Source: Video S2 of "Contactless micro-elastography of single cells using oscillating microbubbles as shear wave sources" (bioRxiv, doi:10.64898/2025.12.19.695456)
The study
The authors place a gas microbubble on the substrate a few micrometres from a single megakaryocyte (MEG-01 line) in culture medium, drive the bubble with a continuous ultrasound signal, and film the cell in bright field with a ×60 lens and high-speed camera. They ask whether the bubble can serve as a contact-free vibration source for measuring cell mechanics.

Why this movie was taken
It belongs to a set of three in which the displacement field inside a cell is filtered around different frequencies. Here the transducer drive is 30.8 kHz and the band kept is 30.5–31.5 kHz. The movie is a computed map, not a raw image: colour gives the X-component of displacement from phase tracking, red positive and blue negative, colour bar −1 to 1 with no unit printed. White outside the cell is masked background; inside, white means near zero. Axes X and Z are in µm. The bubble is not shown. Recorded at 120 kfps; printed clock 0 to 283 µs; some frames are repeats.

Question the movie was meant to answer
In this frequency band, how does the displacement pattern inside the cell change over time and space?

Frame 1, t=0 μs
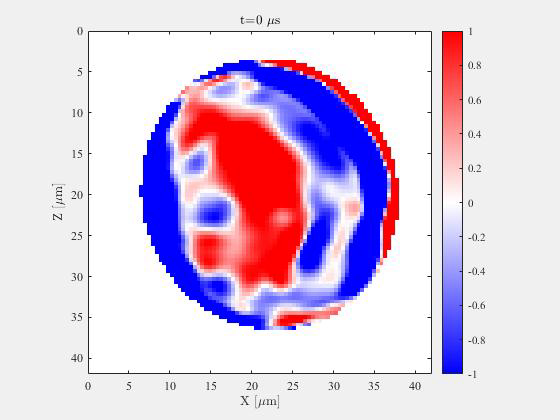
This is a single cell of the MEG-01 megakaryoblast line, about 31 µm across on these axes, being shaken from outside. MEG-01 cells model platelet precursors. Less differentiated ones have a large round or oval nucleus filling half or more of the cell, and lobes and granules become prominent only as they mature [PMC10728061]. Cortex, cytoskeleton and nucleus store elastic energy, while the cytosol dissipates it. A nearby bubble, outside this map, is driven at 30.8 kHz and should send motion into the cell. One cycle lasts about 32 µs, far too fast for motors or actin remodelling to respond, so the experiment probes passive mechanics. If a shear wave travels, its speed and wavelength would report stiffness.

At clock zero the cell is already vibrating, and its parts are not moving together. A central domain roughly 15 by 22 µm is displaced toward positive X, while most of the periphery is displaced toward negative X; near-zero bands separate them. The central domain could be the nucleus moving against the cytoplasm, or simply one half-wave; a single map cannot decide. Small opposite-phase islands on its low-X side hint at local heterogeneity or wave interference. The thin reversed strip along the high-X margin may be a tracking error at the cell edge. Much of the map is saturated, so sign is more reliable than amplitude.

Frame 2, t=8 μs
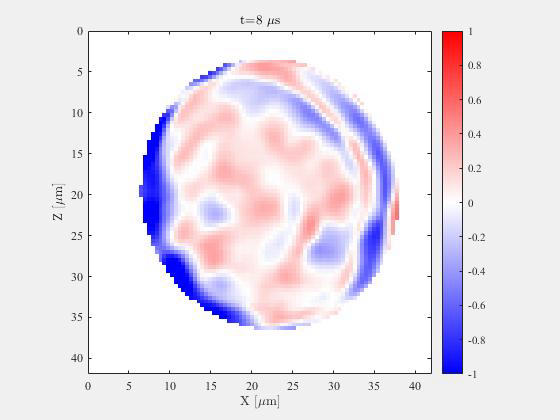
Most of the cell interior is now swinging back through its rest position. The 8 µs step is about a quarter of the 32 µs drive cycle, so tissue near peak displacement at clock zero should now be near zero. The central domain has indeed dropped from saturated to weakly positive, about 0.1 at its middle.

The cell does not cross zero all at once, however. The low-X margin remains strongly negative. It may cross rest a little later, or simply swing so widely that it still exceeds the scale's middle range near rest. Tissue beyond the central border, near X = 30, Z = 20 µm, was close to zero at clock zero and is now weakly positive, about 0.3. It is therefore moving out of step with both centre and margin, as expected near a node where a smaller, delayed motion shows through. The positive area looks as if it has spread to X = 33 µm because the centre has faded to the same weak level, so it gives no evidence that the central border itself has moved.

The negative island near X = 15, Z = 22 µm stays put as it fades, probably marking a local mechanical difference or a node of interference.

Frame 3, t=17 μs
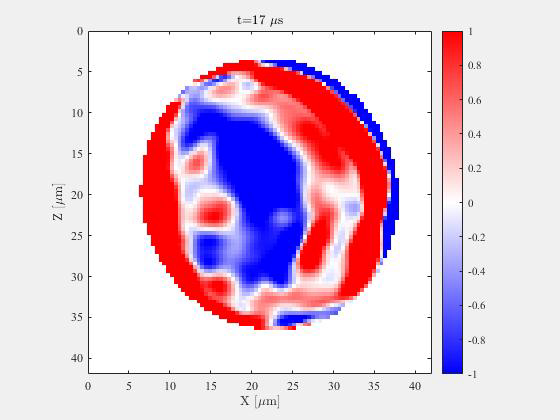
The cell has reached the opposite half of its swing. About 17 µs is roughly half a drive cycle, and the central domain, positive at clock zero, is now strongly negative, while most of the periphery has become positive. At 8 µs both the centre and the low-X margin were still on their original sides, the margin further from rest, so the margin either crossed later or has a larger swing; these frames cannot separate the two.

This reversal is expected of any signal filtered this narrowly, whether waves stand or travel. More telling is that most of the interior moved weakly at 8 µs and strongly now, so its regions mostly swing in phase or antiphase within a fixed layout. That suggests a largely standing pattern. A strongly damped cell, pushed everywhere almost at once, could look the same without reflected waves.

The central edge is again near X = 26 µm, so the nucleus remains a candidate for the central domain. The island near X = 15, Z = 22 µm reverses in place, still opposing the central domain: probably a local mechanical difference or interference.

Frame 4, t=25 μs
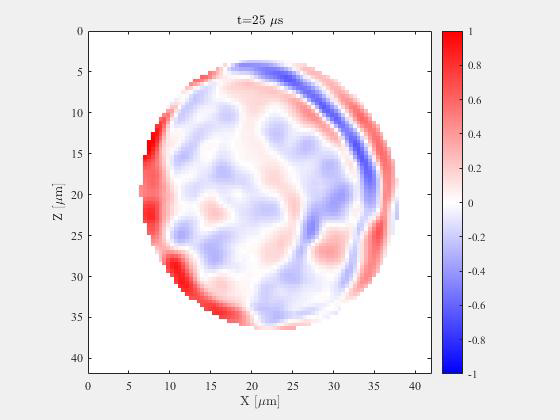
The cell is swinging back through rest again, now three-quarters of the way through its cycle. Most of the interior, saturated at 17 µs, has dropped to weak displacement. With the standing part nearly cancelled, smaller phase differences become visible.

The two margins differ from the centre. The low-X margin is still clearly positive, about 0.55, mirroring its negative remainder at 8 µs; a short delay, a large swing or both would do this. On the upper high-X side, a curved band about 2 µs wide, positive at 17 µs, has already turned negative, so it may lead slightly. A small component progressing from high X toward low X is possible, but amplitudes are clipped and the bands follow the cell border, so they could reflect a cortical or boundary response, or tracking error at the edge.

The central domain has broken into weak patches, with a positive strand near X = 25 µm. Values this small mostly show local phase differences or noise, so they say little about whether the domain moves rigidly. The island near X = 15, Z = 22 µm fades in place, as before.

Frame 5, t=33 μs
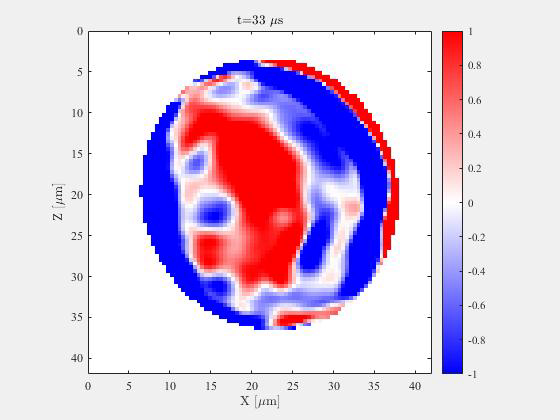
The cell has completed one drive cycle and returned close to its starting pattern. The central domain is strongly positive again, its high-X border is back near X = 26 µm, and most of the periphery is negative. The island near X = 15, Z = 22 µm again opposes its surroundings, so it is locked to this site.

The order of reversal does not form one sweep across the cell. The thin negative band on the upper high-X side, already reversed at 25 µs, has widened inward, and the strand near X = 25 µm has been joined by the rest of the central domain. The low-X margin has reversed since then, but so has a pocket near X = 29, Z = 27 µm, close to the leading side. Frames 8 µs apart cannot rank these two, and growing amplitude can widen the band without a front advancing.

The repeat does not prove elastic recovery, because a filter only 1 kHz wide forces near-repetition. The stable spatial layout is more informative, and could reflect nuclear and cytoplasmic stiffness, resonance set by the cell's boundary, or forcing that reaches the whole cell almost at once.

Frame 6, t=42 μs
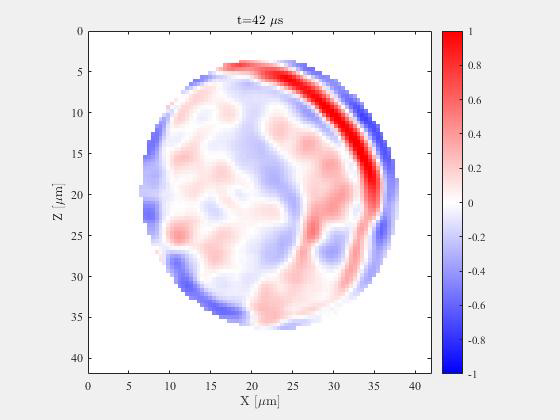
The cell is passing through rest again, about 1.3 drive cycles in, and the high-X band is the first part to show strong displacement. Just inside the upper high-X margin, this curved band has gone from strongly negative to strongly positive while most of the interior is weak. The high-X flank of the central domain has turned faintly negative, whereas the low-X margin is still negative, now weakly, and has yet to reverse. The margin may trail slightly, but the band's early appearance is ambiguous: a region with a large swing looks far ahead even if it crosses rest only a moment before its neighbours. It may be cortex or boundary motion, or edge-tracking error.

Four frames slightly exceed one cycle, so this view falls about 1 µs later in phase than 8 µs. Positive tissue between X = 26 and 33 µm now lies beside the reversed strand, again showing the central border in its usual place. The pocket near X = 29, Z = 27 µm trails its neighbours again, suggesting local heterogeneity, but narrow filtering makes such repetition weak evidence.

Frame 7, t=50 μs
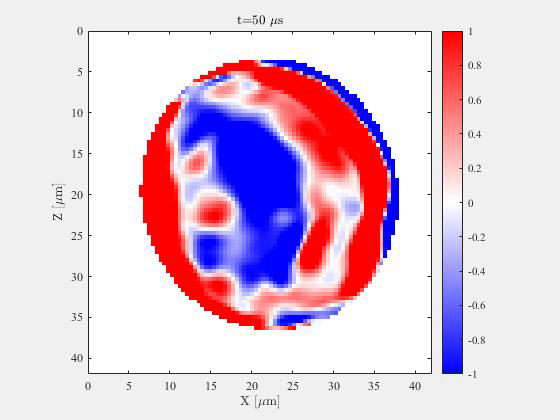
The cell has swung to the opposite extreme, about one and a half drive cycles in, much as at 17 µs. The central domain is again strongly negative, with its high-X border near X = 26 µm, and the low-X margin has completed its reversal to positive. The layout is inverted rather than displaced, which favours a largely standing pattern. The band inside the upper high-X margin has broadened inward, as growing amplitude alone would make it do.

Not all of the periphery follows: material near X = 30, Z = 20 µm was positive at 42 µs but is near zero now, so it probably peaks earlier than its neighbours. Local heterogeneity or overlapping waves could explain this. The island near X = 15, Z = 22 µm still opposes the central domain.

The outermost high-X rim reverses sign across well under 1 µm. Clipping sharpens this border, because two oppositely moving strips that both exceed the scale appear to meet abruptly. The rim could still be an edge-tracking error instead of cortex moving against the cytoplasm beneath.

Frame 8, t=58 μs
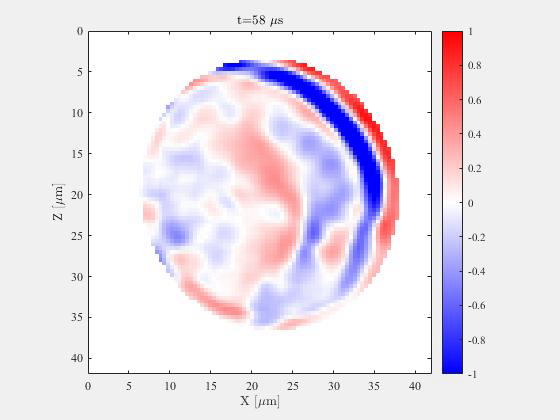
The cell is swinging back through rest, about 1.8 drive cycles in and roughly 1 µs later in phase than at 25 µs. Most of the low-X half now sits near zero together, including the margin that was saturated at 50 µs. A curved band beneath the upper high-X border has already become strongly negative, the periphery inside it is weakly negative, and the central domain's high-X flank is weakly positive.

The low-X margin was clearly positive at 25 µs but is slightly negative now, although the phase has moved on by only about 1 µs. Any lag behind the centre is therefore about a microsecond. Tumour spheroids tested at kilohertz frequencies have shear moduli of 0.45–0.71 kPa [PMC13690292]. On elasticity alone that would give waves of about 0.7–0.8 m/s, needing some 40 µs to cross this cell; viscosity would make them faster and fade sooner. So small a delay fits a largely standing or nearly simultaneous pattern better than a slow front, with the band as a local phase difference or boundary effect. The pocket near X = 29, Z = 27 µm is still positive, again lagging its neighbours.

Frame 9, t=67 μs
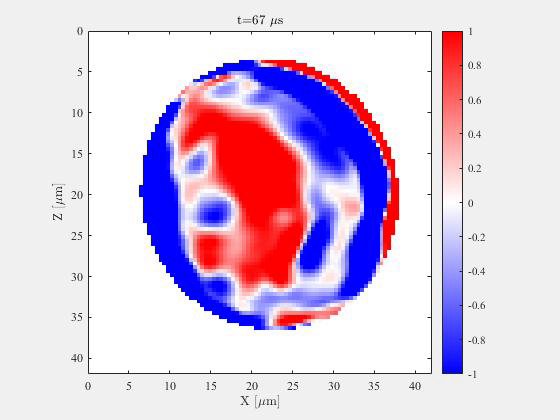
The cell has completed its second drive cycle and is back at the extreme seen at 0 and 33 µs. The central domain is strongly positive again, while the low-X margin, near zero at 58 µs, is now strongly negative. These regions passed through rest together and separated in opposite directions, as expected across a node of a largely standing vibration.

The high-X border of the centre is sharp and lies near X = 26 µm. On the low-X side the margin's inner border lies near X = 11 µm, but between there and about X = 17 µm the tissue is weak and broken by opposite-phase islands. It is tempting to read the 15 µm spacing as half a shear wavelength, but it matches no clean pair of nodes and no wave has been seen to cross it. The cell's boundary or the nucleus could set the spacing, so it gives no stiffness.

Material near X = 30, Z = 20 µm has again weakened from negative to near zero as its neighbours peak, supporting its early timing. The adjacent lagging pocket has only partly reversed. The island near X = 15, Z = 22 µm opposes the central domain again.

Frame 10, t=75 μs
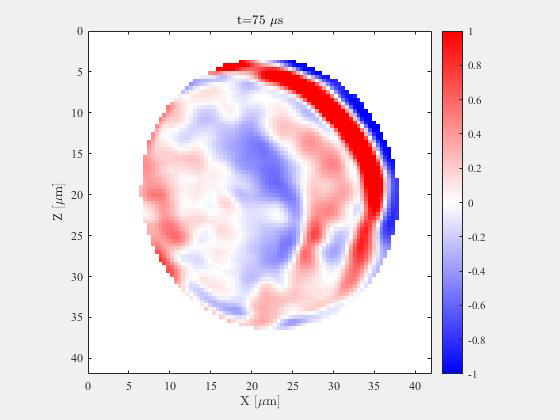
The cell is crossing rest again, about 2.3 drive cycles in, and this time the low-X margin has already turned positive. Frame timing drifts by about 1 µs every cycle, so 8, 42 and 75 µs sample the crossing at successively later phases: the margin went from strongly negative to weakly negative to positive. It therefore crosses rest only a microsecond or so after the central domain's high-X flank, which was faintly negative at 42 µs and is clearly negative now. Its strong negative signal at 8 µs mostly reflected a large swing.

The same reasoning applies to the saturated band inside the high-X border. Across the same three frames it went from near zero to saturated positive, so it too combines a large swing with at most a small lead, and may be cortex or edge-tracking error.

The node near X = 26 µm at mid-height still separates negative centre from positive periphery, even during this weak phase, favouring a largely standing vibration. The pocket near X = 30, Z = 27 µm still lags, while its neighbour near Z = 20 µm has turned positive.

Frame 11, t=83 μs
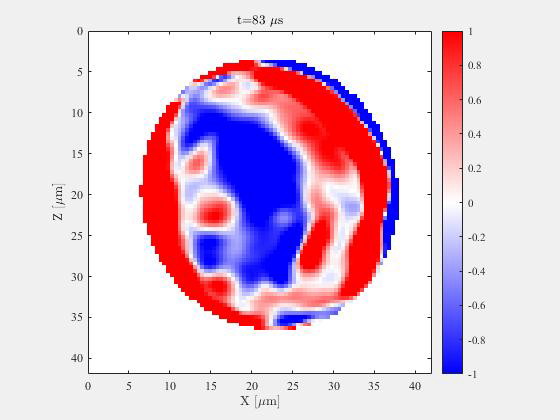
The cell has swung to its negative extreme for the third time, about 2.6 drive cycles in, and its main motion remains a largely standing vibration. The central domain is again strongly negative within a positive periphery, and its high-X border still lies near X = 26 µm. The island near X = 15, Z = 22 µm opposes it once more.

The centre did not reverse all at once. At 75 µs its high-X flank was already negative while material near X = 15, Z = 27 µm was close to zero; both are strongly negative now, though their unequal amplitudes could mimic a delay.

Between the central border and the high-X margin, the tissue near X = 30, Z = 20 µm and the pocket below it had weak, opposite displacements at 75 µs and are now both near zero. I called them early and late, but they probably sit near a node of the main vibration, where a smaller out-of-phase component shows through. Viscous loss or a weak travelling wave could supply it.

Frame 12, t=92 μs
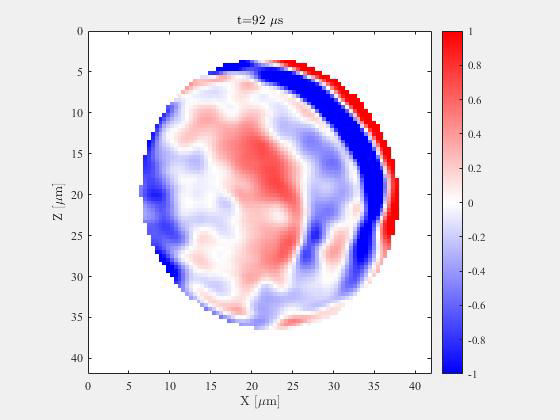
The cell is just past rest, about 2.8 drive cycles in, and its standing pattern is already rebuilding with opposite sign. The 25, 58 and 92 µs frames sample this crossing roughly 1 µs later each time. Across them the low-X margin goes from clearly positive to near zero to clearly negative, while the central domain goes from weak patches to fairly coherent positive motion on its high-X side. Its low-X part is still near zero, so it lags slightly or moves less.

The node near X = 26 µm persists. Beyond it, tissue near X = 30, Z = 20 µm is weakly negative and the pocket near Z = 27 µm weakly positive, reversing their 75 µs signs. Both were near zero at the 83 µs extreme, supporting a quarter-cycle-shifted component, perhaps from viscous loss.

The band inside the high-X border swung between both saturation limits in a quarter cycle, so its true amplitude is well beyond the scale, which exaggerates any lead.

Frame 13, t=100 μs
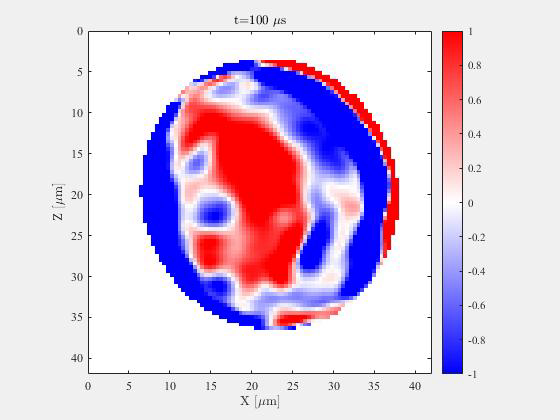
The cell is back at its positive extreme, just over three drive cycles in, and the same spatial pattern has returned. The central domain is strongly positive, the low-X margin strongly negative, and the node near X = 26 µm has stayed put as amplitude grew, again favouring a largely standing vibration.

The low-X part of the interior, mostly near zero at 92 µs, has separated into positive tissue around negative islands near Z = 16, 22 and 31 µm. The islands at Z = 22 and 31 µm and the positive tissue between them were all close to rest at 92 µs, when the centre had already rebuilt, so they seem to share a short delay whatever their sign. The islands are only about 3–5 µm across, much smaller than the central domain. Local structure such as granules or nuclear lobes, interference, or tracking error could produce them.

Tissue near X = 30, Z = 20 µm and the pocket near Z = 27 µm have both faded toward zero, as a quarter-cycle-shifted component predicts. The high-X band broadens inward again, probably mostly through growing amplitude.

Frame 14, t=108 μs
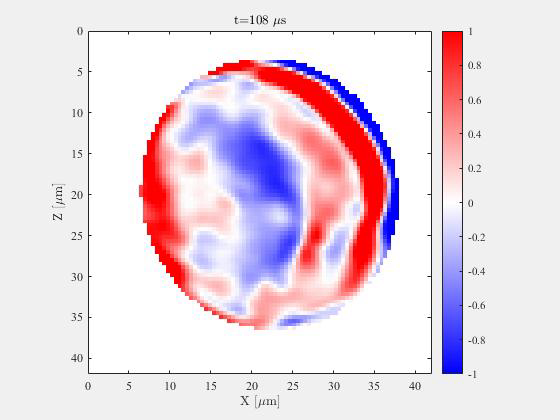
The cell is just past rest, about 3.3 drive cycles in, and its largely standing vibration is already rebuilding toward the negative extreme. The central domain is negative against the fixed node near X = 26 µm, strongest on its high-X side.

Comparable phases at 8, 42, 75 and 108 µs take the low-X margin from strongly negative to strongly positive in only about 2.6 µs of accumulated drift. Its true swing is therefore probably several times the printed scale, confirming that large amplitude can mimic lag after saturation.

The islands near Z = 16, 22 and 31 µm are weakly positive, so they follow the main rhythm in antiphase; the one at Z = 16 µm is strongest here, and had already turned positive by 42 µs, so it runs slightly early. Tissue near X = 30, Z = 27 µm is weakly negative, again fitting a quarter-cycle-shifted component.

Just inside the upper high-X band, a thin strip remains faintly negative although tissue farther inward is positive. A single wavefront moving toward low X would reach the strip first, so interference or edge-tracking error is likelier.

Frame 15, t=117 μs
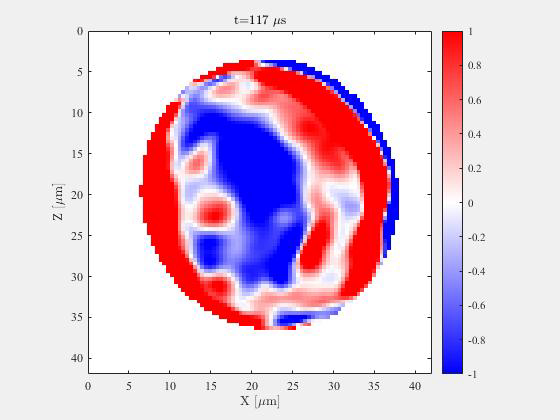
The cell has swung to its negative extreme again, about 3.6 drive cycles in, and the standing pattern has grown in place rather than moved. The central domain has gone from moderately or strongly negative to saturated while its high-X border stays near X = 26 µm, and the low-X margin is saturated positive.

The islands near Z = 16, 22 and 31 µm have strengthened to clearly positive, while material between them near X = 14, Z = 27 µm has become strongly negative. The island at Z = 22 µm grades smoothly through a near-zero ring about 1 µm wide, so phase wrapping is an unlikely cause. Local structure or interference remains possible, but this map cannot identify an organelle.

Tissue near X = 32, Z = 21 µm is now weakly negative, about −0.3, as it was at 17, 50 and 83 µs, and it was weakly positive at each positive extreme. It therefore moves roughly with the centre, although it lies among periphery that mostly swings the other way. The pocket near Z = 27 µm has faded toward zero, so neighbouring patches only a few micrometres apart keep different time, as small overlapping motions near a node would.

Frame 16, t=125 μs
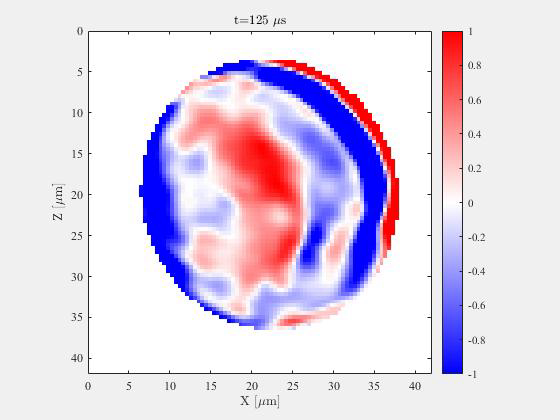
The cell has passed rest, about 3.9 drive cycles in, and its largely standing pattern is rebuilding toward the positive extreme. The central domain has reversed against the same node near X = 26 µm. At comparable phases (25, 58, 92 and now 125 µs), the low-X margin went from clearly positive to strongly negative, mirroring the earlier series and again consistent with a large clipped swing.

With the central domain now mostly unsaturated, its profile can be read: displacement peaks near X = 21–24 µm, only 2–4 µm from its high-X border, and falls toward low X. A simple half-wave between the borders at 11 and 26 µm should peak near their middle, so this spacing is not a plain half wavelength. A mechanical boundary, possibly nuclear, or overlapping waves could cause this skew, though phase differences could contribute.

A spot near X = 24, Z = 23 µm moved less than its surroundings in both frames, suggesting local heterogeneity or a tracking artefact. The small islands still oppose the centre.

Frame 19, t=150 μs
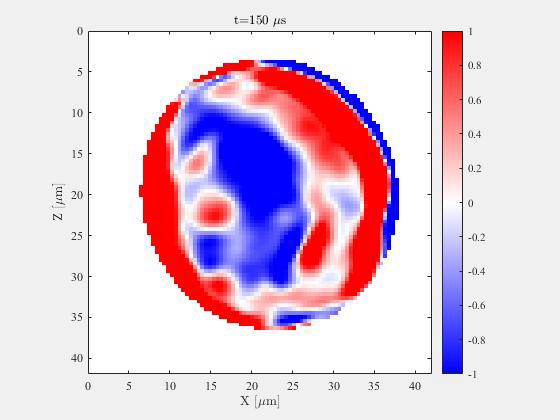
The cell has peaked in the positive direction, near 133 µs, and swung to its negative extreme, about 4.6 drive cycles in. The layout inverted in place, with the central border still near X = 26 µm, so the vibration remains largely standing.

Part of the low-X interior lags, and clipping cannot explain this. Near X = 14, Z = 27 µm the tissue was only 0.24 at 125 µs but is about −0.8 now. Near X = 19, Z = 27 µm it was equally strong at 125 µs, at 0.26, but reaches only about −0.5 now. The two sites therefore do not rise and fall together, and the lower-X one is later by roughly 1 µs. Such a delay could reflect viscous loss or a weak travelling component. The skewed profile at 125 µs was therefore partly phase.

The island near X = 15, Z = 22 µm now reaches about 0.75, locked to its site. The spot near X = 24, Z = 23 µm again moves less than its surroundings, at about half their displacement, so its local contrast persists at the extreme.

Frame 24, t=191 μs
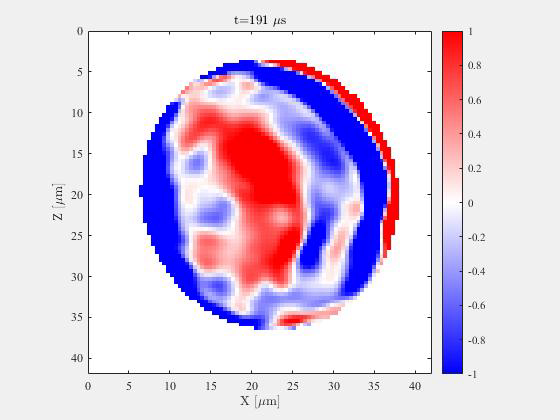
The cell is approaching its positive extreme again, about 5.9 drive cycles in, having reversed three times since 150 µs without moving its main borders. The central domain still meets the high-X periphery near X = 26 µm, so the vibration remains largely standing. Because of timing drift, frames now straddle each extreme instead of catching rest.

Part of the low-X interior still lags. The islands near Z = 22 and 31 µm and the tissue near X = 14, Z = 27 µm are only moderately displaced now, but were stronger late in the preceding swing. The island near Z = 22 µm thus shares its surroundings' delay while opposing them, which suggests a viscous lag or weak travelling component. The island near Z = 16 µm does not fit: it is already stronger than it was late in the preceding swing, so it runs slightly early, and the delay is not uniform across this region.

Near the high-X side, the sign alternates across strips only 2–5 µm wide: negative near X = 28 µm, weakly positive near 30–31 µm, negative again beyond. Boundary reflections, local structure or tracking error could divide motion this finely; one wave as wide as the central domain could not.

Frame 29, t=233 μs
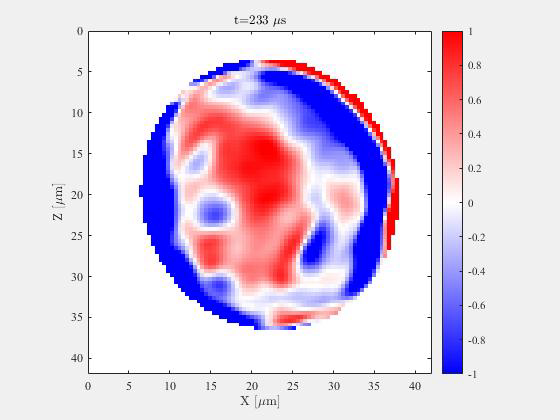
Part of the cell's low-X interior still peaks after its centre. Since 191 µs the cell has swung to its negative extreme and back, and it is now past its positive peak, about 7.2 drive cycles in. The central domain has eased from saturation, while the tissue near X = 15, Z = 27 µm and its opposing island at Z = 22 µm are stronger than at 191 µs. The same tissue lagged on the negative swing too, but narrow filtering makes that repeat weak confirmation. Viscous loss or a weak travelling component could explain it.

The high-X side is mixed. Tissue near X = 29, Z = 15 µm has weakened along with the centre, so it opposes the centre with almost no delay, whereas the strip near X = 28, Z = 27 µm stays strongly negative. Near X = 31 µm, tissue is more positive at Z = 20 µm but has become weakly negative at Z = 27 µm. The alternating strips seen at 191 µs are therefore partly phase-dependent, not a fixed structural pattern. The main central border holds near X = 26 µm, so the vibration remains largely standing.

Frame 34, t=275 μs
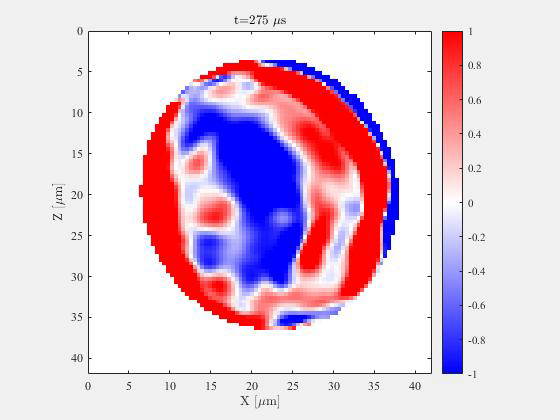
The cell has reversed three times since 233 µs and is near its negative extreme, about 8.5 drive cycles in. The centre is saturated negative against a border still near X = 26 µm, so a largely standing vibration still describes most of the cell.

Neighbouring regions on the high-X side keep different time. Near X = 32, Z = 21 µm, tissue was positive late in each positive swing and is negative now, so it roughly follows the centre, with some lag. Only 1–2 µm inward, near X = 31, Z = 20 µm, tissue that was positive at 233 µs has only just fallen to near zero, so it lags far more. Tissue at Z = 27 µm turned weakly negative while the centre was still positive, and so leads. Such contrasting timing suits overlapping motions near a node, perhaps with viscous loss; one wave crossing toward low X would not produce it.

The spot near X = 24, Z = 23 µm again moves about half as much as its surroundings. It did so at 233 µs too, when the centre had eased, so its contrast is one of amplitude, not timing. A 1 kHz band is narrower than 283 µs can resolve (about 3.5 kHz), so the steady rhythm cannot show whether the cell's response builds up or decays.

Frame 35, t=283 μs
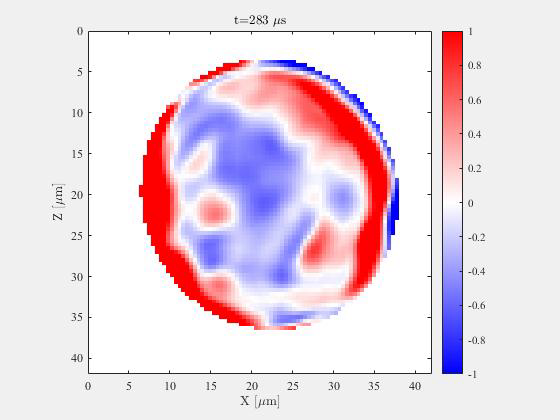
The cell is relaxing from its negative extreme toward rest, about 8.7 drive cycles in. The centre has eased from saturation to about −0.5 without leaving its place, as a largely standing vibration should. Part of the low-X interior keeps more of its displacement: tissue near X = 15, Z = 27 µm falls only from about −0.8 to −0.55, again fitting a short lag from viscous loss or a weak travelling component.

The high-X neighbours still keep different time. Near X = 31 µm, tissue at Z = 20 µm has gone from near zero to clearly negative while the centre relaxes, so it lags; tissue at Z = 27 µm has already turned weakly positive, so it leads. Overlapping motions near a node could explain both.

The upper high-X rim now grades through near-zero tissue, as expected if clipping alone made its border look abrupt at the extremes. Edge-tracking error remains possible.

Overall, the cell shows a mostly fixed pattern with local delays, but this band alone does not yield a secure stiffness.

